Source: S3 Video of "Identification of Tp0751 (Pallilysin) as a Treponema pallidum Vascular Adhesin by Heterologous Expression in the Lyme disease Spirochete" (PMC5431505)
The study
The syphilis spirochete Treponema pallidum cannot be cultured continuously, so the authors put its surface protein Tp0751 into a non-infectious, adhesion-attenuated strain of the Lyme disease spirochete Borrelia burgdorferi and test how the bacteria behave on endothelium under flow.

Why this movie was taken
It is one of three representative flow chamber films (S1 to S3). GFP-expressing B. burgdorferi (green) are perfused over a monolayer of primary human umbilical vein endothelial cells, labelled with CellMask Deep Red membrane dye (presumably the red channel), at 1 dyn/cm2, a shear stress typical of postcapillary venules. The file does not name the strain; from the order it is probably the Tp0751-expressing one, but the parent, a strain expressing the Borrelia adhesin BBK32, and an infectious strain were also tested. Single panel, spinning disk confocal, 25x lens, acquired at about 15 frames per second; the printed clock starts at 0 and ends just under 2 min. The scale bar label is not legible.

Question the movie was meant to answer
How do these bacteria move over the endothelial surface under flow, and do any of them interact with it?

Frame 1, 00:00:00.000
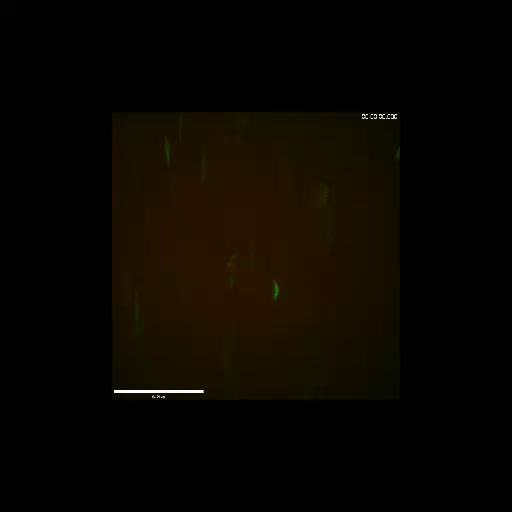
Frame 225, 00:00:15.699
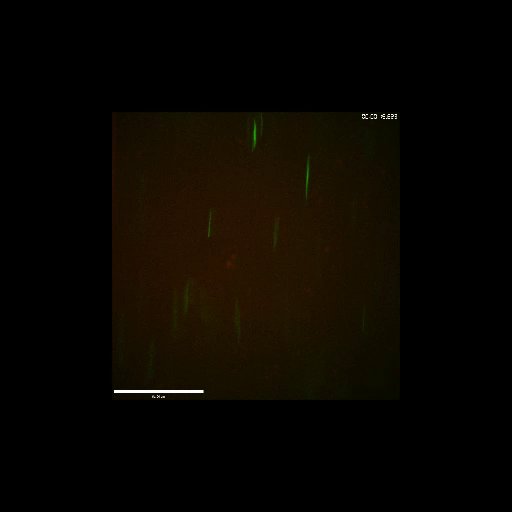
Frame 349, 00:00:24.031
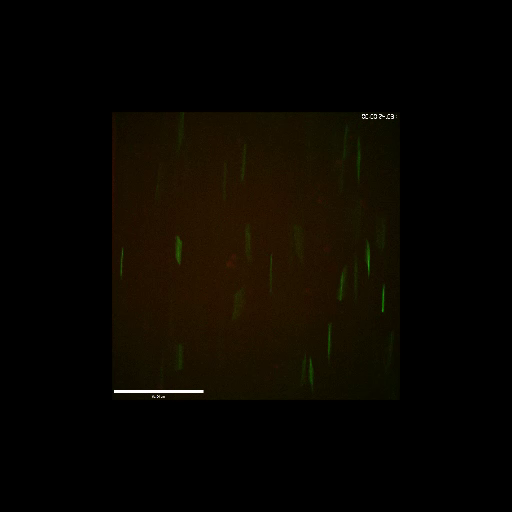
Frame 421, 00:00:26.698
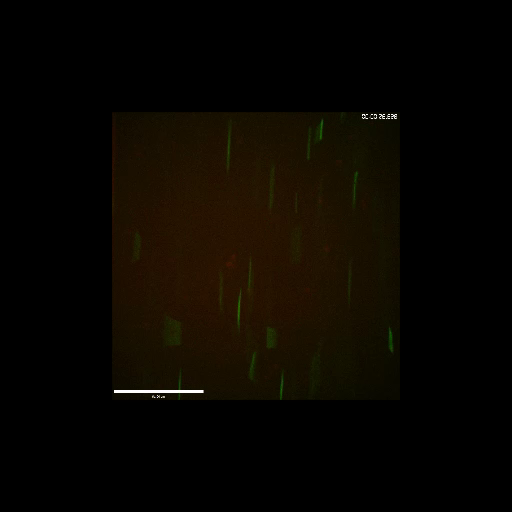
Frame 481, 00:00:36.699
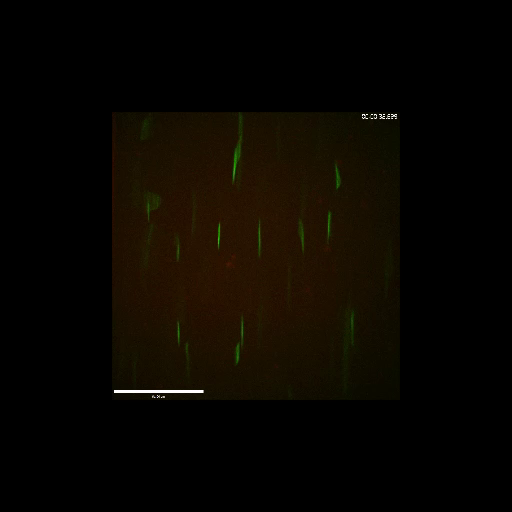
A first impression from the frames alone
One spirochete stops for a fraction of a second and pivots about part of its body. Seen: near 7.8 to 8.0 s a sharp arc lies across the flow, keeps its crest in place and swings one arm downstream; moving smears lie in its lane before and after. A hook-shaped trace at about 7.7 s on the same side may be the same cell, but identity is uncertain. Known: near-wall drift slows cells but does not stop them. Inference: a short bond held by part of the body, or a snag on surface relief. The crest staying put while an arm moves suggests that contact was not spread along the whole cell. It is the only likely catch noted in two minutes.

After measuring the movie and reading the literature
Drifting spirochete stops and turns on a speck
One bent spirochete drifting over blood-vessel cells stopped for about a third of a second with its middle on a tiny fixed membrane-dyed speck, turned about 44 degrees around that point so that one half moved against the flow, and was then carried away.

What cannot be settled comes first. This is one event in one cell, seen at every third frame, and the film has no blocking or bare-surface control. Cause, and any link to Tp0751, are untested.

The event itself is real. In S3, the Tp0751-strain film, a bent spirochete lying across the flow drifts about 62 px per 0.2 s, is stopped at frames 106 and 109, and is moving again by 112. While stopped, its centre moves at about 2% of its drift speed and its trace is sharp. Length and fluorescence agree well enough before, during and after to treat it as one cell.

The first reader saw a fixed crest with one moving arm. Measured, the arc keeps its shape and turns 44 degrees about its own centre, with a fit error of 0.3 px; one end moves downstream and the other 5.4 px upstream. So the hold, whatever it is, was local and near mid-body. That part of the reader's inference stands.

A further check changed my view of the cause. Averaging the red channel over the film, without the event, shows a small static spot 0.5 px from the pivot, present before the cell arrived. Only 0.45% of the field lies that close (within 1.5 px) to any of the 35 spots. A snag on, or sticking to, a dye-positive speck is now the leading explanation, ahead of a bond to plain endothelium. I looked for the spot after seeing the event, which weakens the figure.

Two results go against a simple story. GFP lies over the same spot in 11 other sampled frames without another hold. And the cell's tilt was already changing while it drifted, by a similar amount per step, so the turn may be tumbling that continued around the held point and not a turn caused by the hold.

The same kind of stop was not found elsewhere: 0 of 2 other flow-chamber films, and no second case among inspected candidates in this one. S1 and S2 show long-anchored cells instead, and S2 a hooked cell dragged slowly.

Brief pauses are reported in the paper as counts, lifetimes and forces, and brief contacts away from the ends were described in mice. Left as new is the measured swivel and its match to a speck, in one cell. The group's biomechanics paper could not be read.

Next test: at full frame rate, score every pause for turn and for distance to a red spot, in all strains and on a blocked surface.

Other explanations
1. Short adhesive bond to plain endothelium, the spot being coincidental (0.2). For: pausing is the counted behaviour in these films and lifetimes reach about 0.5 s. Against: the 0.5 px coincidence. A bond formed on the speck itself belongs to the best explanation.

2. Hold is real but the turn is carried-over tumbling (0.35, compatible with the best explanation). For: tilt moves -28, +1, +36 over frames 103-109, a similar step before and during the hold. Against: the fixed point stays at the speck and one end goes upstream with the centre stopped.

3. No contact, only slow near-wall fluid (under 0.05). Against: 2% of drift speed, back to drift within 0.4 s; streak lengths in the field are ordinary.

4. Two different cells (under 0.05). Against: GFP sum, length, centre and lane agree.

5. Repeated or spliced frame (under 0.01); checks.

6. Contact at one end (0.1). Against: both ends move 4-5 px; a short tether cannot be excluded.

7. Active motion by the cell (0.1). Shape is kept, but active rotation is not excluded.

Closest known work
PMC2408724 (opened) is nearest: in mouse vessels, transient contacts occur at the tip 'or elsewhere on the bacterial cell body'. Same: a brief, partial, non-end contact. Differs: qualitative and in vivo; the passages read describe no turn about mid-body, no arm moving upstream and no speck. What is left as new is only the measured swivel and its match to a speck, in one cell.

PMC5431505 (source, opened): pauses and lifetimes only. 
PMC5235898 (Ebady 2016, the group's biomechanics paper): not readable; it may contain this. 
PMC10434219: word search only, no match. 
PMC9166660, PMC2542414, PMC5349612: abstracts only.

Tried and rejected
My first draft said no red structure was seen at the site; averaging the red channel showed one, so that was wrong. Repeated frames, two cells and a pause in the flow: rejected. Other stops in S3: six short 'stationary pairs' among 3697 objects; those inspected were crossing smears or field-edge objects; cross-flow candidates at 598, 952, 1546 were moving smears. Green occupancy at the red spots: 34 consecutive-frame pairs over 35 spots; the long run at the central spot (frames 799-838) is static debris; most of the other pairs were not inspected one by one. Stops shorter than 0.2 s: not testable. The stop detector does find the anchored cells in S1 and S2.

